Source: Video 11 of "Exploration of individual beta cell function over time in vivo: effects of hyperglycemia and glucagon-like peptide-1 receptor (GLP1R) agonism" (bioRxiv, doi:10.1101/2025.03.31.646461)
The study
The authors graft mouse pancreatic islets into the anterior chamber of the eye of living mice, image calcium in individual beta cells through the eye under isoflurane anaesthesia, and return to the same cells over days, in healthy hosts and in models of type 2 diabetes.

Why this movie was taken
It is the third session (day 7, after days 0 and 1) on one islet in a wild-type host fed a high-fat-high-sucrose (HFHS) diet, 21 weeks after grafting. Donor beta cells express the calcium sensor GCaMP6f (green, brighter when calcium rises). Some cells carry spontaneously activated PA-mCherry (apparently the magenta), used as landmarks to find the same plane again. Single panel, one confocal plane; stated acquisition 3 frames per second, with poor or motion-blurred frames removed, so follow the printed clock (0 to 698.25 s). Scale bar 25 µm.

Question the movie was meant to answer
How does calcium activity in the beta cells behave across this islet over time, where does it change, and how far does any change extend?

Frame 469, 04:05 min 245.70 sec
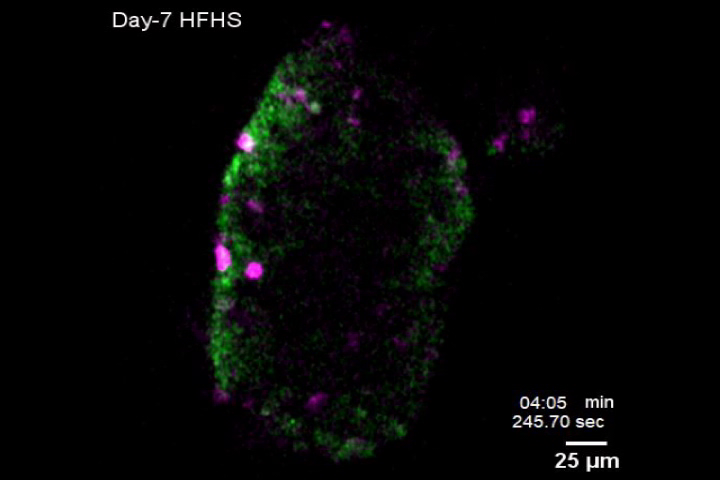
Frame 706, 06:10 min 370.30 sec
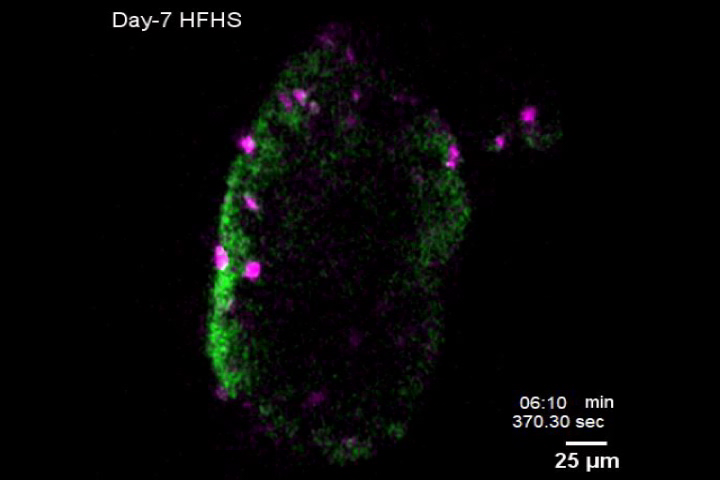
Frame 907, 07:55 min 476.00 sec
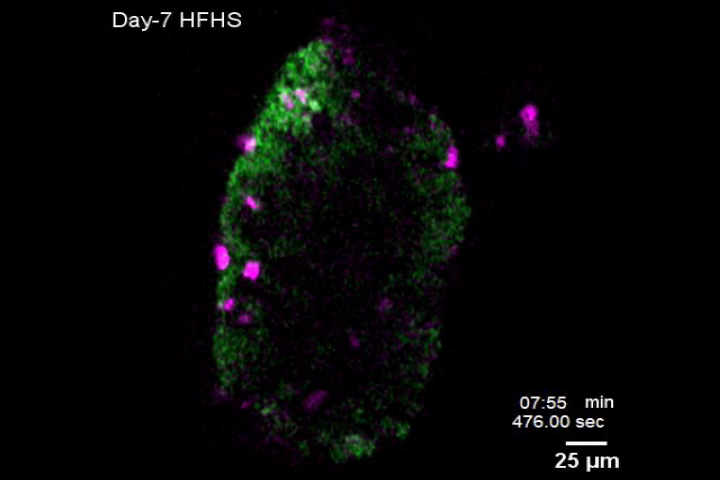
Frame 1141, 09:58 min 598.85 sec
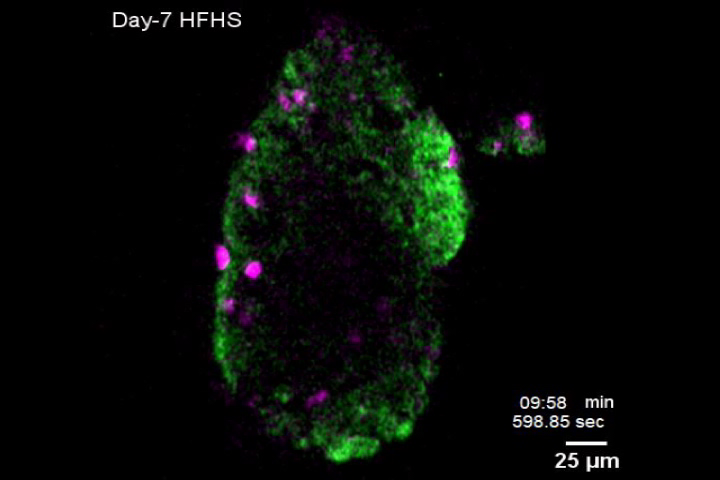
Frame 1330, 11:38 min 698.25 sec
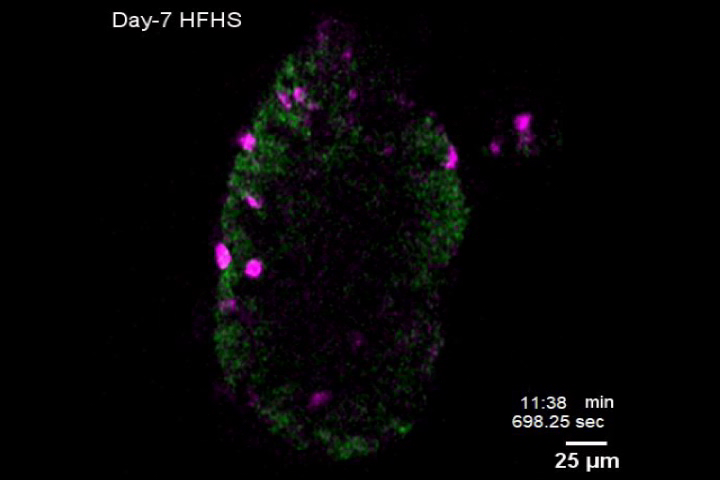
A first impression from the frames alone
The lobe's delay behind the flank lengthens over several cycles, then the lobe drops a beat and restarts close behind. Seen: three runs of growing delay, at about 437-488, 503-560 and 615-692 s. Overall I counted 34 flank pulses and 27 lobe pulses, close to a 5:4 ratio. The unanswered flank pulses near 488 and 560 s, and the one near 692 s with no lobe answer before the movie ends, come only about 4-8 s after a late lobe pulse. Earlier the same lobe could fire every 11-12 s. Inference: the lobe may be refractory for more than about 4-8 s but less than 11 s, so a late pulse makes it miss the next one. This looks like stepwise conduction failure in heart tissue, but two oscillators with different intrinsic rates and weak coupling would give similar phase slips. The lobe's fairly steady 15-20 s intervals favour its own rhythm, while the 24 s gap around 488 s looks more like a pause after a missed beat. Beta-cell waves and gap-junction coupling are established. A repeating lengthen-then-skip pattern in a living graft is, as far as I know, not a standard description.

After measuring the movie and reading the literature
Two islet regions drift out of step
In one session on one grafted islet in a mouse on a high-fat-high-sucrose diet, beta cells on one side pulsed with calcium 14 times while the opposite side pulsed 18 times, falling steadily later and then missing a turn, which fits two weakly linked clocks better than a tiring conduction path, although the cause was not tested.

No test of cause could be run: no coupling block, no stimulation, no volume and only every third frame. What follows is timing in one session of one islet.

The first reader's pattern is real. In landmark-aligned frames the lobe falls later behind successive flank pulses, then skips one and restarts close behind. Four of four completed runs do this; a fifth ends with the film. Delays go 1.0, 4.9, 7.9 s then none; 1.2, 2.2, 7.2, 9.4 then none; 3.2, 9.8 then none; and, before the stated interval, 1.5 rising unevenly to 9.3 then none. Drift is near zero and the clock linear. The counts are 18 flank to 14 lobe onsets after 430 s, not exactly 5:4.

The reader offered two readings. The refractory, fatigue-like one is not supported; the two-oscillator one is favoured. The proposed test, delay against recovery time, looks persuasive (rho -0.89), but shuffling the lobe's own intervals gives the same value, and the unrelated satellite gives -0.92. Answered and unanswered beats overlap at 6.7-9.3 s of recovery. Early in the film 8 of 9 lobe onsets came before a flank onset, though only 4 by at least one frame step and under shifting focus. In 4 of 6 late beats the flank and shoulder had gone dark before the lobe lit.

Several measurements pull the other way. In 2 of 6 late beats the shoulder was still bright. The base fired 3-7 s before the lobe in 4 of 6, so another route is possible. A linear recovery rule predicts lobe onset slightly better than its own clock (1.9 against 2.4 s, more parameters). The shallow slope, the phase preference (p about 0.01 from 300 s, 0.045 from 430 s, uncorrected, 1 of 6 pairs) and ordered growth (p = 0.003 from 300 s, 0.235 from 430 s) suggest the lobe is not fully free. Weak coupling fits; partial conduction is not excluded.

The sequence appears in 0 of 5 other movies. Day 0 bursts irregularly, day 1 is silent, day 8 was not tested by beat, and the chow islet is synchronous on both days opened. With one islet per diet, a diet effect cannot be claimed.

The paper plots the session (Fig. 2G-J iii) and calls such waves abortive and non-propagating; it does not measure regional timing. Changing wave origins (PMC11820133) and reduced coordinated area (PMC9274093) are known. What is left is modest: a counted drift and skip between two regions of a living graft. Full-rate raw data, volumes and local stimulation of the flank would settle it.

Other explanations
1. Wenckebach-like conduction fatigue and block, about 13%. For: delay rises as recovery shortens; a linear recovery rule has the lowest residual; the 24.7 s gap after a missed beat; 2 of 6 late beats with shoulder still lit. Against: 8 of 9 early lobe onsets before the flank; 4 of 6 late beats after the flank went dark; answered and unanswered recovery times overlap at 6.7-9.3 s; shuffles and the satellite reproduce the curve. A 10 s delay over about 130 micrometres means about 13 micrometres/s (my estimate).

2. Drive or a linking path outside the plane or through the base, about 12%. For: one confocal plane; base fires 3.2-6.6 s before 4 of 6 late beats. Against: the strip between base and lobe is dim; flank and lobe counts differ (18:14), which one shared source gives only with block added.

3. Artefact of focus, motion, removed frames or aliasing, about 5% for 430-698 s. Against: shifts near zero, clock linear, the two flank regions agree (R = 0.95). Before 170 s this risk is higher.

4. Fully independent oscillators are included in the 70%; slope and phase preference argue mildly against.

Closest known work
Nearest: the source preprint 10.1101/2025.03.31.646461 (opened): same islet and session, failed spread and low connectivity. Left as new: the beat-by-beat drift and skip between two regions.
PMC11820133 (opened, selected passages): 3D imaging; waves start at the periphery, the wave axis changes in 57% of 25 islets; the passages read describe changing origins, not separate regional rates.
PMC9274093 (opened, selected passages): NOD islets, smaller calcium-coordinated area (0.58 vs 0.32 between clusters) and reduced coupling in a subset, but no significant correlation between coupling and coordination; no beat-by-beat phase.
PMC5743929, PMC6624746, PMC10803032, PMC8119479: openings only; heterogeneous coupling and intrinsic dynamics.
Asynchronous regions in Cx36-deficient islets are recalled, not checked. In 8 searches no paper on phase slips or Wenckebach-like beats within an islet was found, which is a weak negative.

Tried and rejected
- Delay against recovery as a test of conduction: nearly built in for any two clocks.
- Fixed 5:4 locking: counts are 18:14 and 27:23.
- Refractory window of 4-8 s: answered and unanswered beats overlap.
- Four separate regional rhythms (claimed in my first version): withdrawn. Base and flank both have 18 onsets from 430 s; satellite and lobe both have 14, and the satellite's 17.2 s mean leaves out one 36 s gap. Only flank against lobe is clear.
- Different entry route in late beats: lobe sub-region times differ by under 0.2 s, below the 1.575 s step, so uninformative.
- Lobe acting on flank intervals: not found (rho -0.03 from 300 s; -0.37, p = 0.20 from 430 s).
- Day 8 (video 15): PBS r = 0.05, Exendin-4 r = 0.60, but unregistered, with shared motion dips that can raise r and a hand-placed flank region; not used as evidence for coupling or autonomy. A check's region placement on this movie was wrong and is discarded.
- Checks failed (movies not yet opened).

